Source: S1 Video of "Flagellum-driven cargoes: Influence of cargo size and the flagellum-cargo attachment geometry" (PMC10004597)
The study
The authors use theory, simulations and experimental recordings to study how a micron-sized bead moves when attached to a flagellum isolated from the green alga Chlamydomonas reinhardtii. The membrane is removed, leaving the axoneme, which is reactivated with ATP.

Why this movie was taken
It is the example experiment of a single axoneme attached at its basal end to a 1 µm bead, in 1 mM ATP. It is a single-panel, greyscale 2D microscopy view; the shapes were recorded at 1000 Hz. A red curve is drawn along the axoneme, with a red dot at one end and a blue circle at the other; the paper does not explain these end markers. In the matching figure, yellow lines are the traces of the basal (bead) end and cyan lines those of the distal tip. The printed clock runs from 0 to 508 msec. Scale bar 2 µm. The attachment geometry cannot be determined for certain in 2D.

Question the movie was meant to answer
How does the axoneme change shape over time, and how, if at all, do its two ends and the bead move?

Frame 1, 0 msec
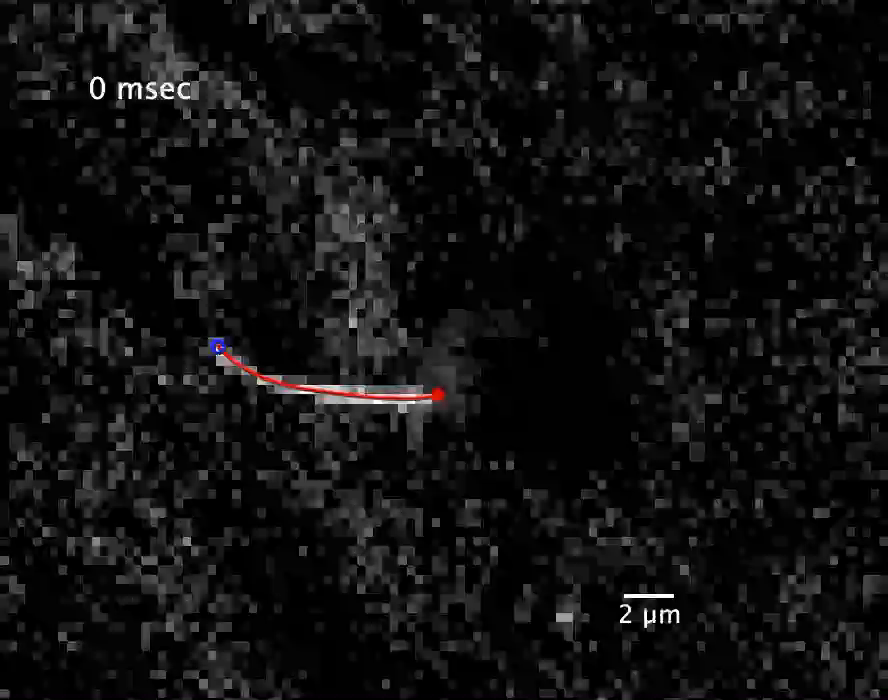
The system is a single axoneme, the motor core of a *Chlamydomonas* flagellum. Nine doublet microtubules surround a central pair, and dynein arms on each doublet use ATP to push against the neighbouring doublet. Links between doublets and constraints at the base limit this sliding and turn it into bending. From other work, dynein activity alternates across the axoneme, so bends form rhythmically and usually travel from base to tip, tens of times per second at ATP levels like this 1 mM. With the membrane and cell body gone, the beat must come from the axoneme itself, fuelled by ATP in the buffer. At this scale viscosity dominates, so a 1 µm bead on the basal end adds drag, and the experiment asks how the beat moves that load.

At 0 msec the axoneme, about 9 µm long, holds one shallow arc, nearly straight toward the red-dot end and more curved toward the blue-circle end. This could be one phase of a beat combined with the static curvature known in these axonemes, about 0.25 rad/µm in one study (PMC4924999); one frame cannot separate the two or show that it is beating. The bead is barely visible here, but the paper's bead-tracking view of the same moment shows it at the red-dot end, which is therefore basal. Its bright halo, about 5 µm wide, hides the true attachment point.

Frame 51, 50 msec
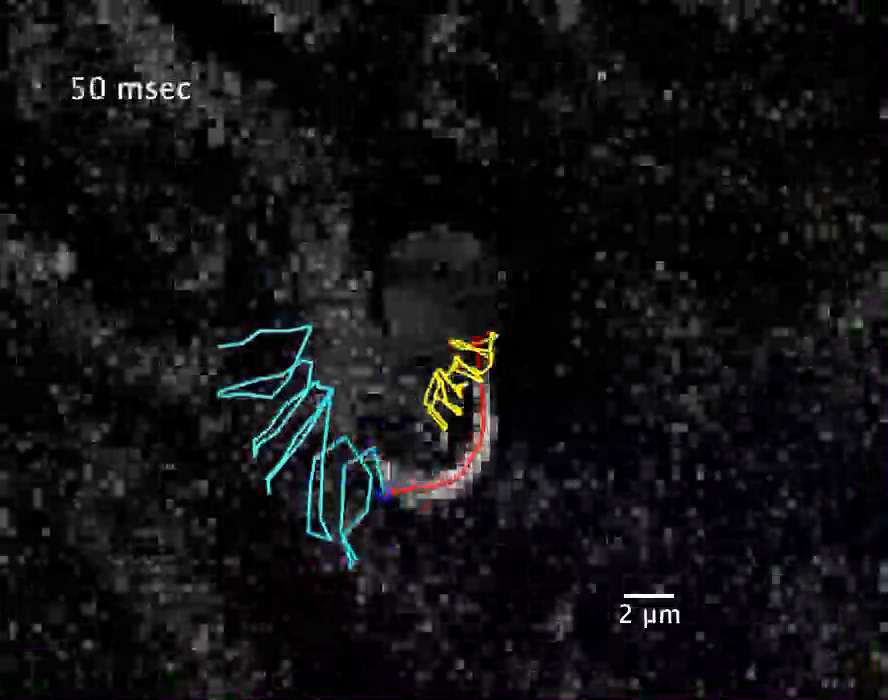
The axoneme is beating at about 114 Hz, with five to six cycles in 50 msec, faster than the roughly 68 Hz reported for bead-free axonemes in one study (PMC4924999). In each beat a bend forms near the base and runs to the tip within about 4–5 msec: the axoneme is gently curved at 2 msec, sharply bent in its basal half at 3–4, bent in its distal half by 6–7 and nearly straight at 9. This is direct evidence for a base-to-tip wave, probably from dynein-driven sliding switching progressively along the doublets. The basal end (yellow trace) makes loops of about 1–2 µm while the tip swings 4–5 µm, as expected if bead drag damps the loaded end.

The axoneme curves almost only toward one side and straightens between bends, so the wave rides on a static curvature. That asymmetry probably helps turn it: averaged over the beats, its axis rotates about 70° and its base advances, bead end leading. A faint disc beside the base, the halo of the defocused bead, shifts with this turn. Off-axis attachment could also drive turning; this view cannot separate the causes.

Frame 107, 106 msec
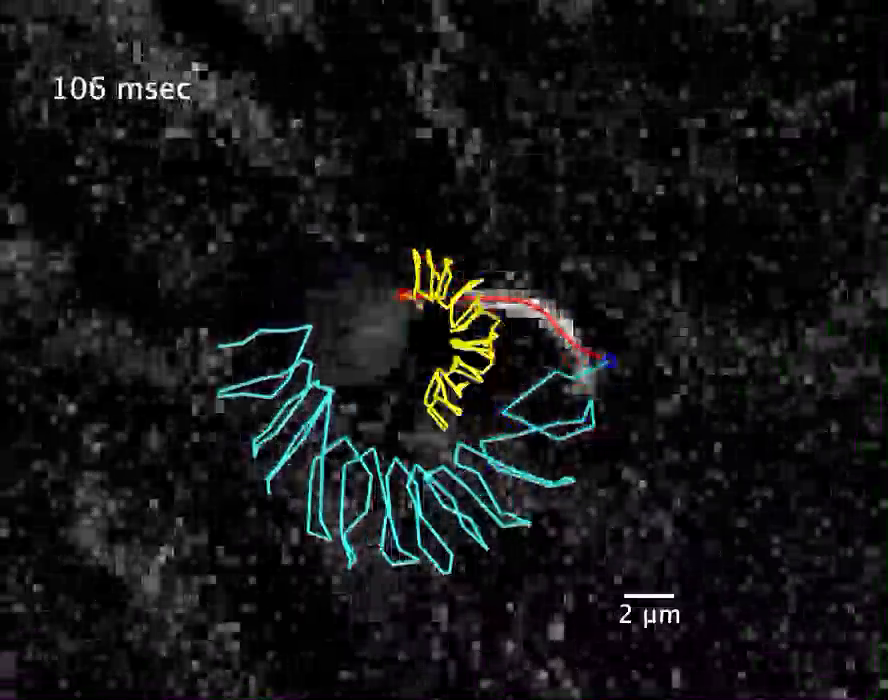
The axoneme is now swimming bead-first around a tight curve, because its beat keeps turning it the same way. The beat runs at about 108–110 Hz, with no sign that ATP or dynein activity is failing. The base-to-tip axis rotates about 80–100°, or roughly 15° per beat, while both ends trace arcs around a shared centre, the tip's wide and the base's narrow. Within each beat the axis rocks back and forth by about 30°, so these turns largely cancel and leave a smaller net turn.

The bead, seen here as a faint disc, shifts about 3 µm and swings around the base by nearly the same angle, so the axoneme is carrying it along as well as turning it. It stays toward the axoneme's concave side, hinting at sideways attachment, which could add to the turning from static curvature; a 2D view cannot confirm this.

The axoneme alternates between strongly hooked and nearly straight in every beat, as each bend forms near the base and runs off the tip. The tip's slight reverse bend at 106 msec is uncertain because the drawn curve leaves the visible filament there.

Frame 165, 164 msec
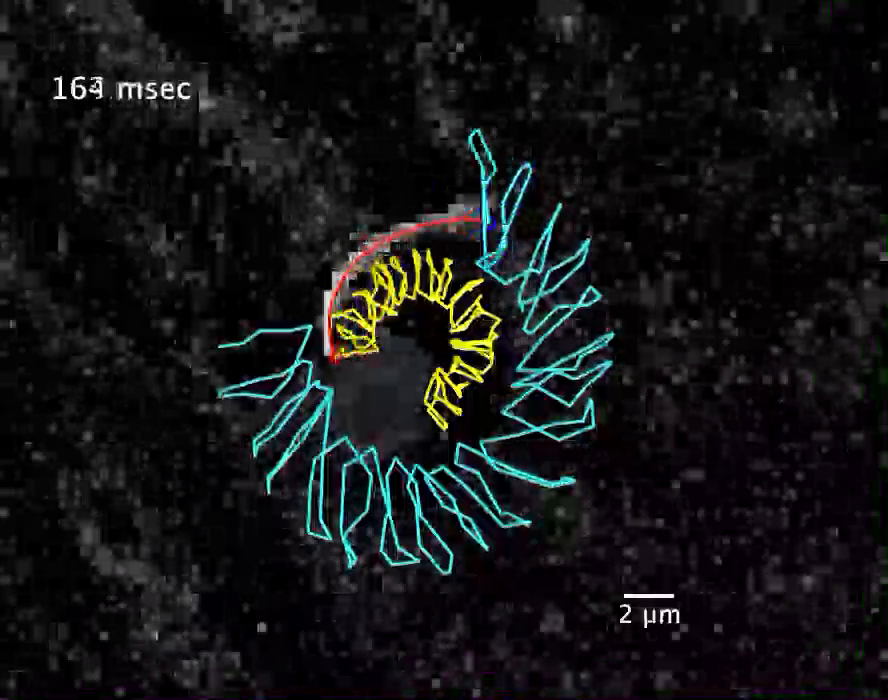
The axoneme keeps swimming bead-first around the same curve, which is what a beat with a constant turning bias would produce. It beats at about 115 Hz, so dynein shows no sign of running down. Since the start, the tip has swept roughly two-thirds of a circle, while the base traces a tighter arc inside it.

The axoneme's averaged axis turns about 90°, and the faint disc of the bead swings around the base by about 80–90°. The bead therefore keeps pace with the turning axoneme and stays on its concave side. That fits firm, off-axis attachment, but does not prove it: a towed bead on a looser joint could follow on average too, and the halo hides the contact.

One beat near the end shows the motor at work: a bend forms close to the base at 154–155 msec, reaches mid-length by 156–157 and the distal part by 158, then the axoneme is nearly straight at 160–161 and a new basal bend appears by 163–164. This is a bending wave passing from base to tip within about 5 msec, always toward the same side, rather than a gradual stiffening or relaxing.

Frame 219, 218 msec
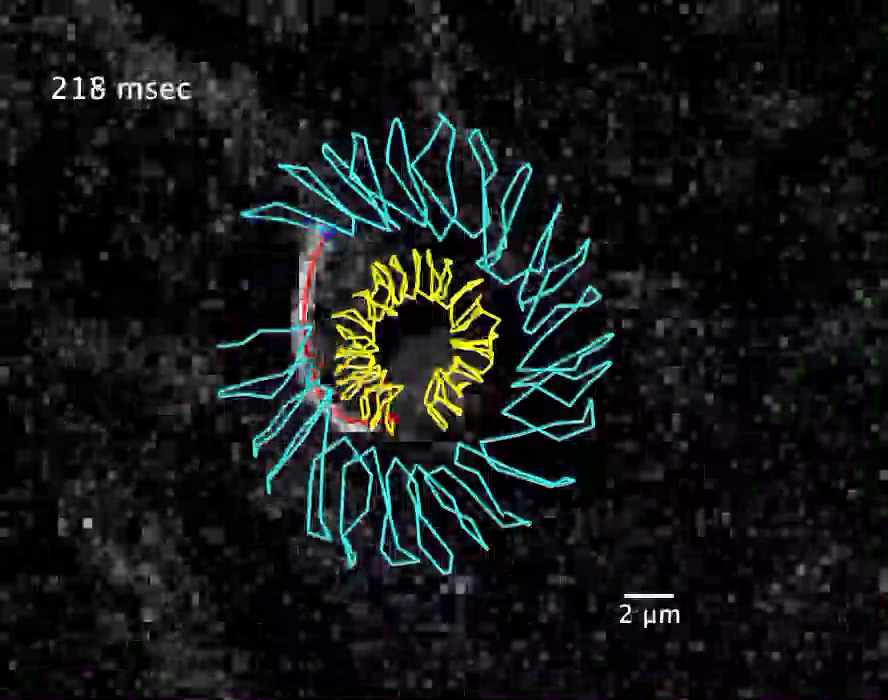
The axoneme has almost completed a circle: both ends have travelled nearly nine-tenths of a turn around a common centre since the start, and the bead-carrying base is back within about 2 µm of where it began. A path that nearly closes points to a steady turning bias in each beat, since a fluctuating one would make it wander. The axoneme makes about six beats in 54 msec (roughly 110 Hz), and the turn since the start averages about 13° per beat, so dynein probably has ample ATP and the bead's load is not slowing the motor over this time.

The bead, a faint disc, again swings around the base by about 90° and stays on the concave side. It also moves bodily along its own curved path beside the base. This is consistent with firm, sideways attachment, but still cannot separate bead geometry from static curvature as the cause of turning.

The axoneme continues to send one bend per beat from base to tip, passing each time from hooked to nearly straight, as at 188 msec.

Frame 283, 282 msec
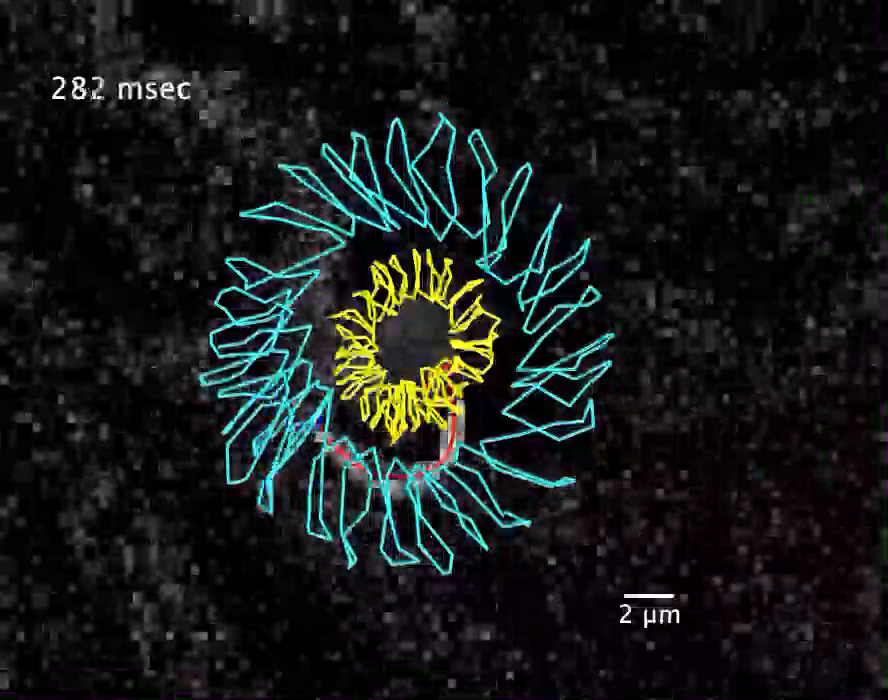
The axoneme completes its first full circle at about 250 msec, then starts a second lap close to the first, so the turning bias is steady. The tip's loops run up to about 1 µm outside the first lap's, a small drift of the orbit. The axoneme makes seven beats in 64 msec (about 110 Hz) as its axis turns another 90–95°, or 13° per beat, again suggesting ATP is not limiting.

The wave direction is visible within a single beat: the bend lies around mid-length at 219 msec and in the distal part by 220–221, the axoneme is almost straight at 223–224, then a new bend grows near the base at 226–227. This is base-to-tip travel, probably from dynein-driven sliding switching progressively along the axoneme.

The faint disc of the bead seems to sit at the orbit's centre, but that is misleading: its halo is wider than the gap inside the base's traces, which hide the rest. The paper's tracking of the bead in the same recording shows its centre circling at about 2.5 µm radius, nearly the same as the base's orbit. The axoneme thus hauls its load around the circle rather than pivoting on it.

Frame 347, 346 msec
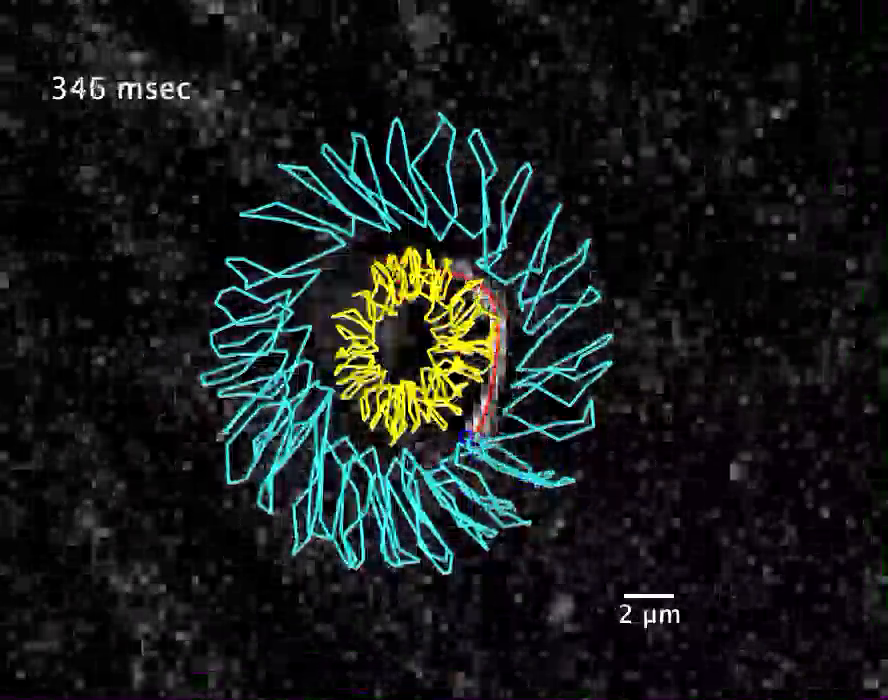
The axoneme repeats the same bending wave on its second lap, so each beat still adds a similar small turn. The base-to-tip axis rotates by almost 90° in 64 msec; at about 110 Hz that is seven beats, or 12–13° each. The motor is therefore steady, but the orbit is not fixed: the base now runs about 1 µm inside its first-lap ring on this side, clearest at 285–304 msec. A sideways shift of the whole circle would do this.

The wave again runs from base to tip within a beat: the axoneme bends in its basal half at 298 msec, is hooked around mid-length at 300, bends only toward the tip by 302 and is nearly straight at 304. The bends all curve the same way, fitting a wave on top of static curvature.

The bead's disc fades and is mostly hidden behind the traces by 335–346 msec, though the paper's bead-tracking view shows it still travelling around its ring just ahead of the axoneme. This interval adds little about how it is attached.

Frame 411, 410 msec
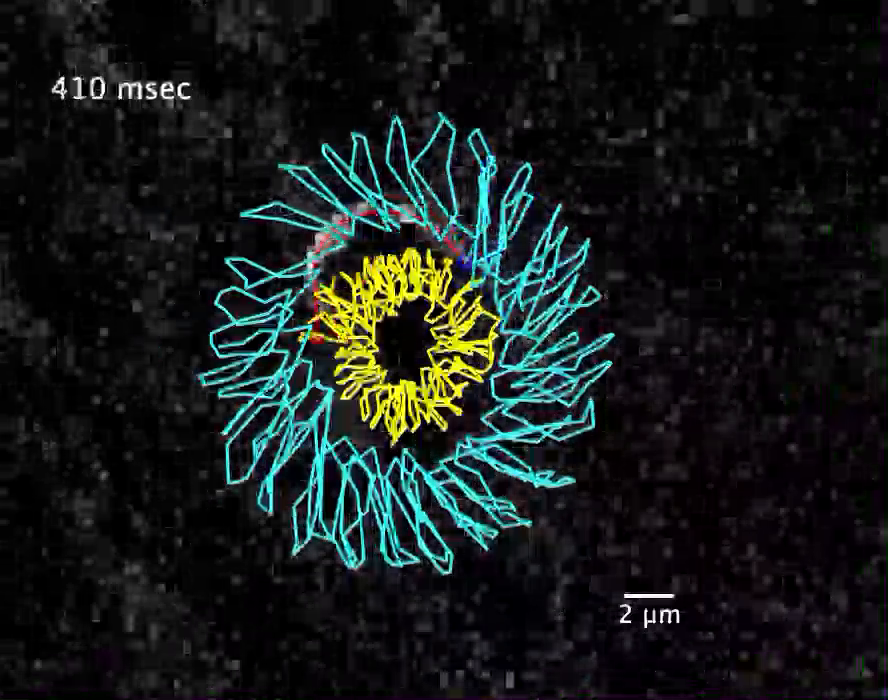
The axoneme continues its second lap while the whole orbit slides sideways. The bead-carrying base now loops about 1 µm or more outside its first-lap ring, while the tip, on the far side, swings inside its earlier track. Earlier in this lap the base ran inside its ring on the opposite side, so one steady drift of the orbit's centre, about 1.5 µm per lap, explains both. The turning bias therefore holds, but the path does not quite close. A small net advance per lap, Brownian motion or weak fluid flow could each cause this; a background speck in the paper's bead-tracking view drifts the same way, but less.

The base-to-tip axis turns roughly 95–100° in 64 msec, or about 14° per beat at about 110 Hz, so neither dynein nor its ATP supply shows signs of failing. The wave still runs from base to tip: the axoneme is nearly straight at 359–361 msec, bends in its basal half and around mid-length by 363–365, and only toward the tip by 367. The bead is too faint here to add evidence about its attachment.

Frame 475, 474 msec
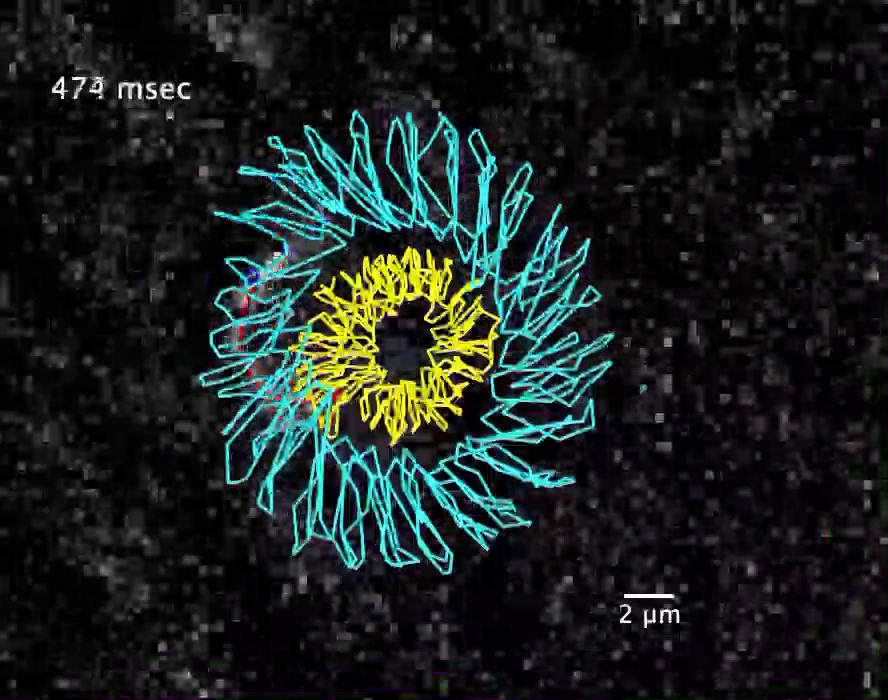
The axoneme nears the end of its second lap, still turning the same way at nearly the same pace. Its base-to-tip axis rotates about 75–95° in 64 msec, or 11–14° per beat at about 112 Hz, so the motor shows no sign of fading after nearly half a second.

The tip now gives a useful test of the orbit drift. On the far side it swung inside its first-lap track, but on the side where the base has shifted, it reaches about 1 µm outside that track. This is what a sideways shift of the whole orbit predicts, rather than a larger or smaller turning circle, though its cause remains unknown.

The beat is unchanged: a bend grows near the base at 426–427 msec, reaches mid-length at 428, moves distally by 429–430 and leaves the axoneme nearly straight at 432–433, one base-to-tip wave in about 6 msec. A very faint patch inside the base's traces is the only part of the bead's halo they leave visible, so it cannot settle the bead's attachment.

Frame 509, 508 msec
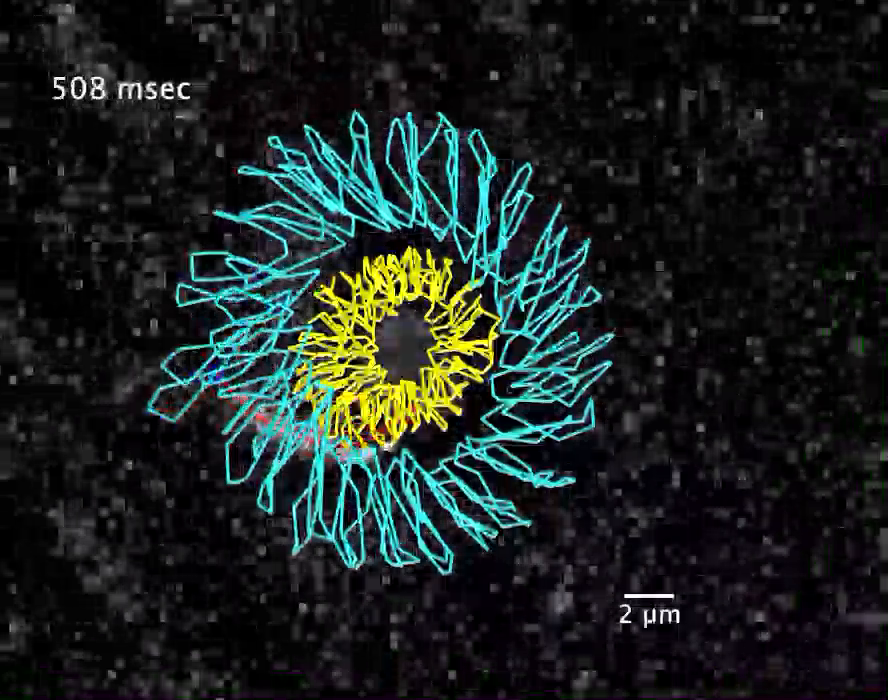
The axoneme completes roughly its second lap still beating. Its tip adds about four sweeps in 34 msec, near 114 Hz, and its axis turns about 45°, or roughly 11° per beat. With no clear slowing over half a second, dynein and ATP supply probably remain adequate.

The stroke's alternation is plain: the axoneme is nearly straight with its tip flung outward at 494–497 msec, bends near its base by 499, is hooked around mid-length by 500–501, then straightens again by 504 as the bend leaves through the tip.

The tip now reaches about 2–3 µm outside its first-lap track and the base 1–1.5 µm outside its own. Sideways drift is enough to explain this: the orbit's centre has been sliding toward this side since the start, and once that shift is removed the two laps overlap to within about 0.5 µm here. The axoneme's pointing angle and beat therefore need not have changed.

The bead's disc reappears on the axoneme's concave side, consistent with an off-axis bead, but the traces hide any contact with the base. The cause of turning remains unresolved.

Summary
The axoneme is a self-driven motor: from other work, dynein arms burn ATP to slide neighbouring doublets, and structural links turn that sliding into bending. From 0 to 508 msec it beat at about 111 Hz without clear slowing. In every beat that could be followed, a bend formed near the base, ran to the tip within about 4–6 msec and left the axoneme nearly straight (for example 2–9, 154–164 and 426–433 msec), so the waves travel from base to tip.

Because each beat's back-and-forth turns did not quite cancel, the axoneme gained about 13° per beat and swam bead-end first around a tight circle. It closed one lap at about 250 msec and a second by about 508, when its axis pointed almost as at 0 msec. The base kept to an inner ring roughly 2.5 µm in mean radius and the tip swept a wider one. The whole orbit slid sideways by about 1.5 µm per lap, which put the base inside its old ring near 300 msec, outside it by 410, and the tip 2–3 µm outside its old track near the end.

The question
The movie answers most of this. Shape change is clear: a repeating base-to-tip wave on a static curvature that bows the axoneme almost only to one side (compare 3–9 and 154–164). End motion is clear: the tip swings about 4–5 µm per beat and the base 1–2 µm, while both circle one slowly drifting centre (106, 282, 508). The bead shows here only as a faint disc, blurred wider than 1 µm and later masked by the traces. The paper's bead-tracking view of the same recording shows its centre wobbling about 1–1.5 µm per beat and circling at 2.5–2.7 µm radius, alongside the base. It stays on the axoneme's concave side and turns with it on average. Firm, sideways attachment fits, but 2D views cannot prove it or separate bead geometry from static curvature as the cause of turning.

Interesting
1. The bead is hauled around nearly the same size of circle as the base, at about 60 µm/s averaged over the beats, yet gains only about 1.5 µm per lap. A turning bias this strong makes the axoneme a fast local stirrer but a poor long-distance carrier. Fairly sure of the motion; test with a patterned fluorescent bead, which would also show whether the bead spins rigidly with the base.

2. The turn per beat stays near 11–15° over two laps. This suggests that curvature or attachment geometry, rather than random dynein fluctuations, sets the bias. Static curvature could be enough: in the paper's calcium-free comparison movie, at lower ATP, an axoneme with no visible bead also swims in circles, while one with a bead-like disc in 0.1 mM calcium follows a far straighter path. Fairly sure of the steadiness, unsure of how much the bead adds; compare several attachment angles on similar axonemes at the same ATP and calcium.

3. The orbit drifts steadily, and the tip's late excursions vanish once that drift is removed (compare 410 and 508). A small net advance per lap from the beat, flow or stage movement could each cause it; a background speck moves the same way, but less. Moderate confidence; passive beads nearby would measure flow.

